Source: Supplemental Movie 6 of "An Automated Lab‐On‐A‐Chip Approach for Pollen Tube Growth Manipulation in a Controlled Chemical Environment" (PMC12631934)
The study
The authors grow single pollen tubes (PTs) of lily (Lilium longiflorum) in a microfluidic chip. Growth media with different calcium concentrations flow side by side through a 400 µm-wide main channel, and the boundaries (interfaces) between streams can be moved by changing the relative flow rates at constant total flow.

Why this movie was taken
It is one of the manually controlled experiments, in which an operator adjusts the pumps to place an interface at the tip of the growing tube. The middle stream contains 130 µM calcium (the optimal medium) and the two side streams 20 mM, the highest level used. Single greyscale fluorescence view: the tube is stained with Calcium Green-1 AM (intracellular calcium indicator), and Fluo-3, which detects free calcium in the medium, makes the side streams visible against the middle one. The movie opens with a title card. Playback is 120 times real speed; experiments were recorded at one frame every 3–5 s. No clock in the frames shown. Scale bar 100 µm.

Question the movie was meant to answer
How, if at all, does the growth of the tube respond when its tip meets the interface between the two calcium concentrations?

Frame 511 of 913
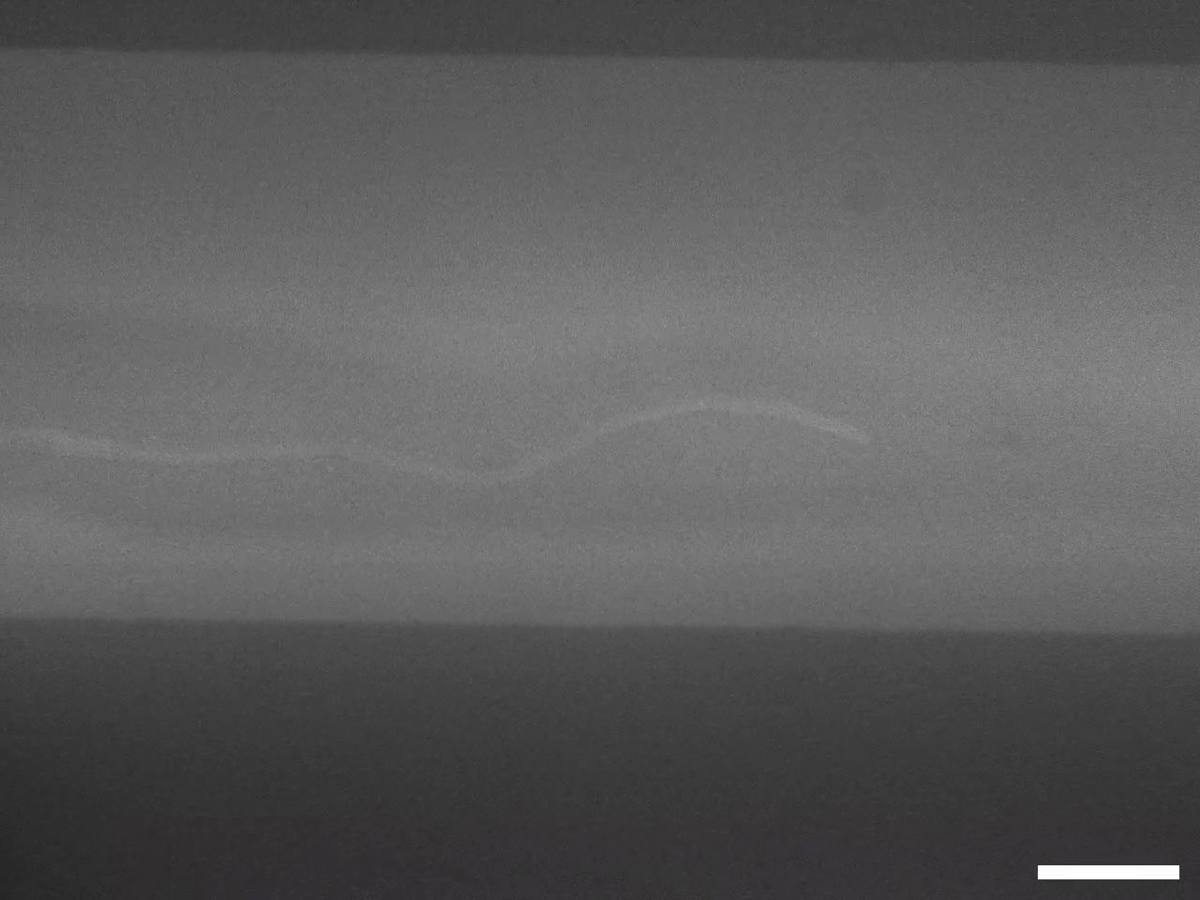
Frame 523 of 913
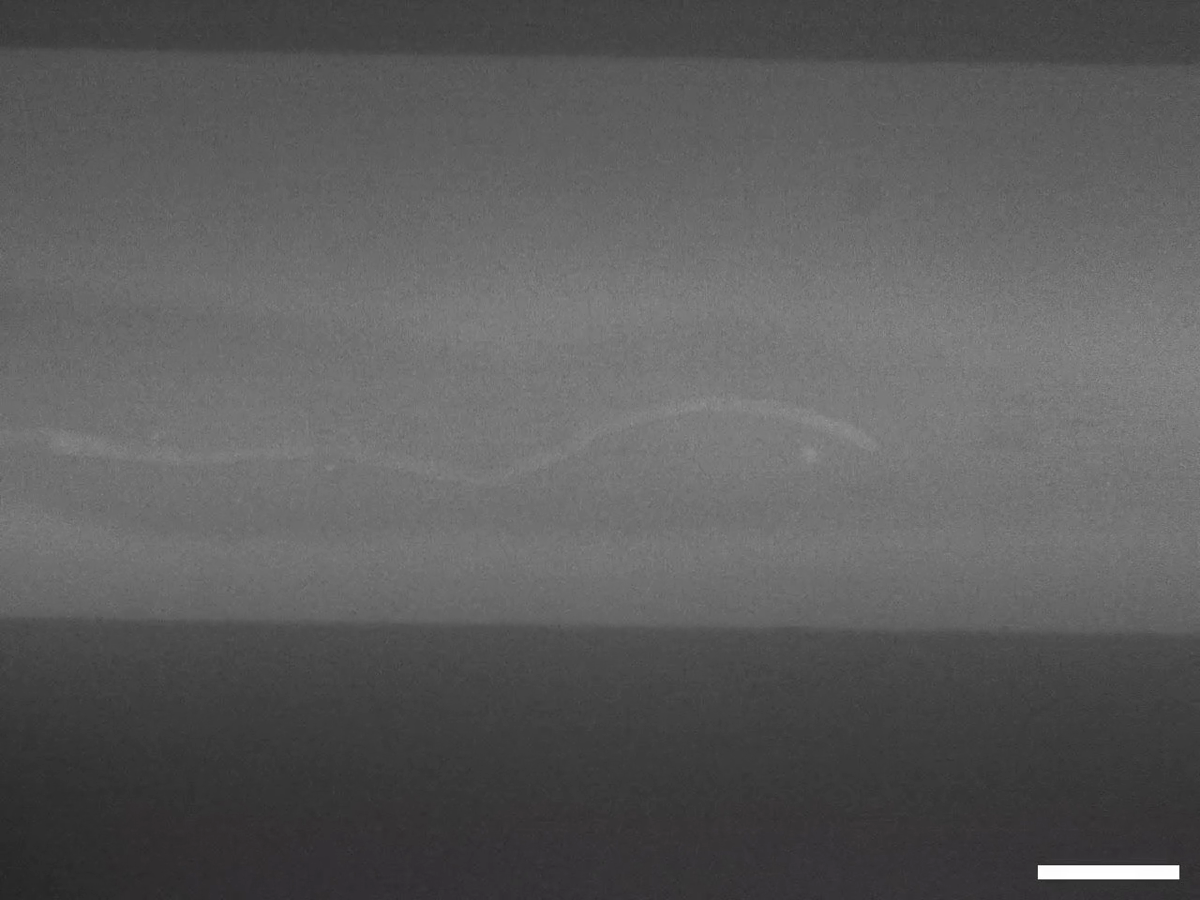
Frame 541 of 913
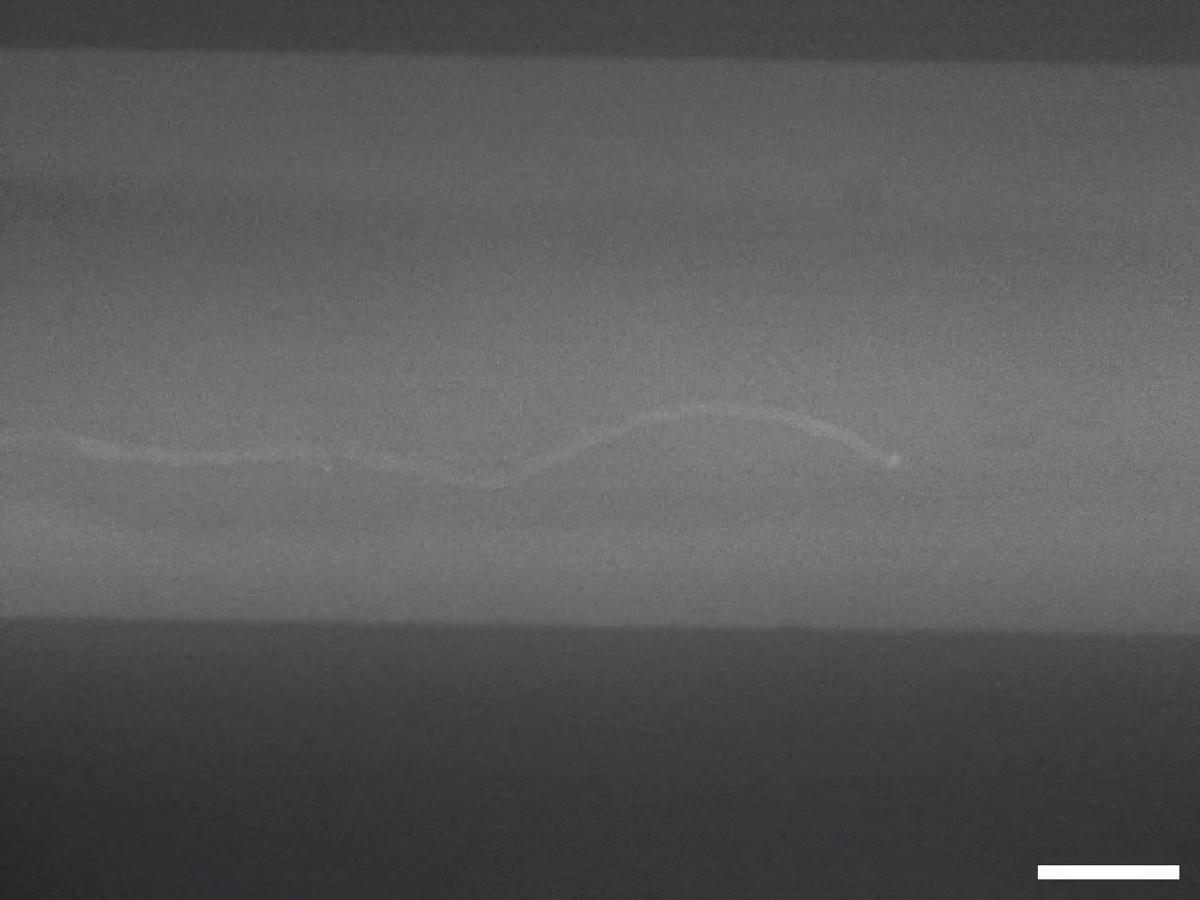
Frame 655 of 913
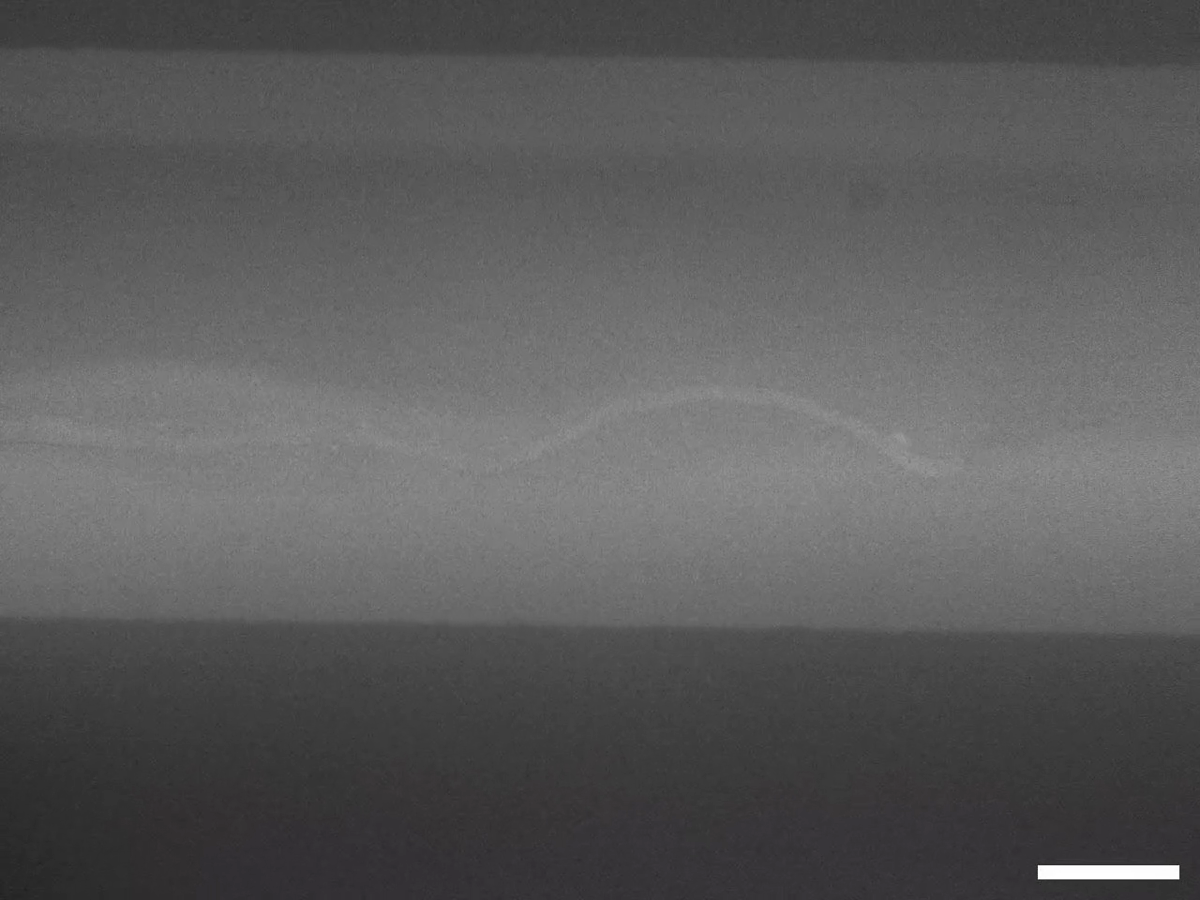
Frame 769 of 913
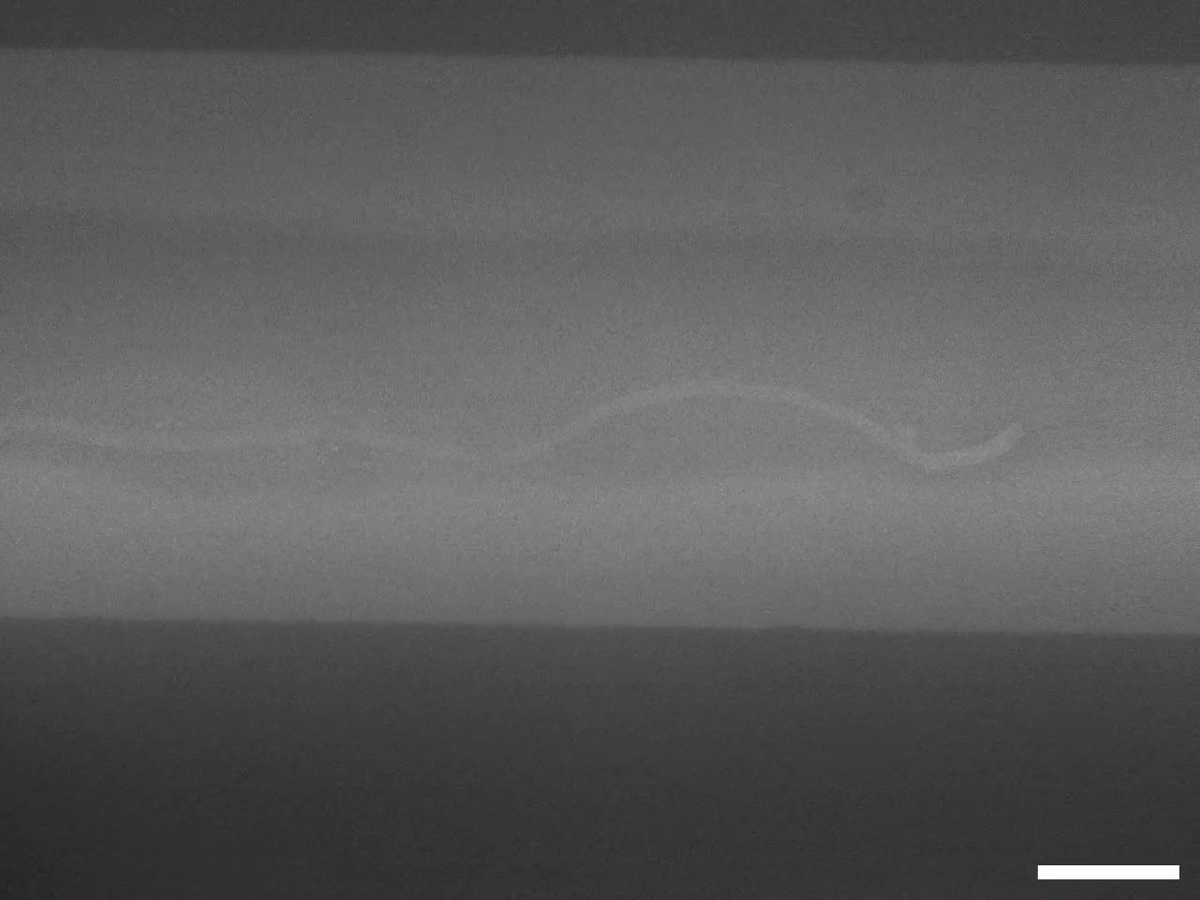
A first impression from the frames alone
The tube levels and then hooks away from the second high-calcium stream, reversing its earlier turn. The frames show a tube descending at about 30-40° toward the second stream, levelling at its edge, then rising about 35° away in new wall, while the older arc stays put. The earlier turn was the opposite way, away from the opposite stream, so a fixed handedness, drift or alignment by axial flow explains the pair poorly. Tip growth is known to follow the site of secretion, so the growth site probably moved to the low-calcium flank. Whether one-sided pectin stiffening, asymmetric influx or osmotic and dye differences did this is inference. It is the movie's main result and close to what it was made to test.

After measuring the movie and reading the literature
Pollen tube turns back from high-calcium stream
One lily pollen tube growing towards a calcium-rich stream levels off at its edge and grows away, reversing its earlier turn; the authors already label and plot this as its second turn.

A pollen tube lengthens only at its tip, so a turn is written into its wall as it grows. The question was whether this lily tube, having turned from one 20 mM calcium stream, turned the other way at the opposite one, and whether that is news.

Two limits come first. The paper's control section contains no osmotically matched interface, so calcium specificity at 20 mM is not settled. And in this movie a particle reaches the tip a few frames before the operator switches streams, so this event alone cannot separate the two.

The turn is real, in one tube and one event. The finished wall runs from 35° downward, through level, to about 40° upward, and the live tip agrees apart from doubtful, steeper values just past the particle. The bright band changes sides at frames 547-551 and the tip is level near frame 640, about six minutes later on an inferred clock. The channel wall does not drift and no splice was found.

The first reader said the older arc stays put. It does not: its crest moves by up to about 25 µm as flows change. But its slope changes little, so passive lifting does not make the hook.

I withdraw one argument of my own. The curvature begins at the particle rather than beyond it, so contact is a somewhat stronger rival. It remains unlikely, because curving continues for some 90 µm and five of five other movies show a turn away from a calcium-rich stream with no particle seen at the tip. Three of the five show opposite turns in one tube. Headings could be measured in two: Movie 3 goes from +19° to -38° and back to -3°, Movie 4 makes a small version. These are the authors' chosen examples.

The paper already reports this. Figure 2g marks it as turn #2, and Figure S13g plots it, although its zero crossing is about four to five minutes earlier than mine, perhaps through a different time zero. Figures S9 and 5 show further 20 mM turns, and Figure 3 simulates the gradient. No tube turned in the three control groups, of five, five and four tubes.

A shift of the growth site to the low-calcium flank is plausible from Arabidopsis guidance, but nothing here images it. The finding is sound, intended by the authors, and not new.

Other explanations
Particle contact: raised to about 0.08 as the main cause, because the curvature in the finished wall begins at the particle and its arrival coincides within about 10 frames with the switch. Against: curvature continues to about x 1020, some 90 µm beyond it, and turns occur with no particle seen at the tip in the 5 other movies. Passive bending by flow: the old arc is lifted up to 25 µm, but its slope barely changes and the hook persists; about 0.02. Fixed handedness or wandering: about 0.02; opposite turns in one tube, and straight growth in the plotted controls. Dye gradient: excluded in the authors' hands, 0 of 9 tubes turning. Osmotic or general salt effect: not excluded; 0.15-0.2 as a major contributor.

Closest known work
PMC12631934 (opened): same tube, same turn, labelled and plotted; nothing biological is left as new. PMC5698331 (opened, passages): Arabidopsis tubes steer towards LURE1 after active ROP1 shifts to the new growth site. Same: tip growth redirected by a lateral cue. Different: attraction to a peptide, not avoidance of calcium. PMC5158026, PMC6404937 and PMC9037660: listings only, not opened.

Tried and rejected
Live headings at frames 527-575 are unusable (brightness dip, then particle), and those at 587-605 are doubtful. The tip finder of a check dropped out at 523-535 and often after frame 663. In a check the tracker locked onto walls or stream edges in Movies 5 and 7 and in 11 of 19 Movie 4 samples; those numbers are discarded. Exact tip-to-interface distance was not measured because Fluo-3 contrast is low and illumination uneven. My first claim that the tube descended at -45° for 20-35 µm past the particle is withdrawn.

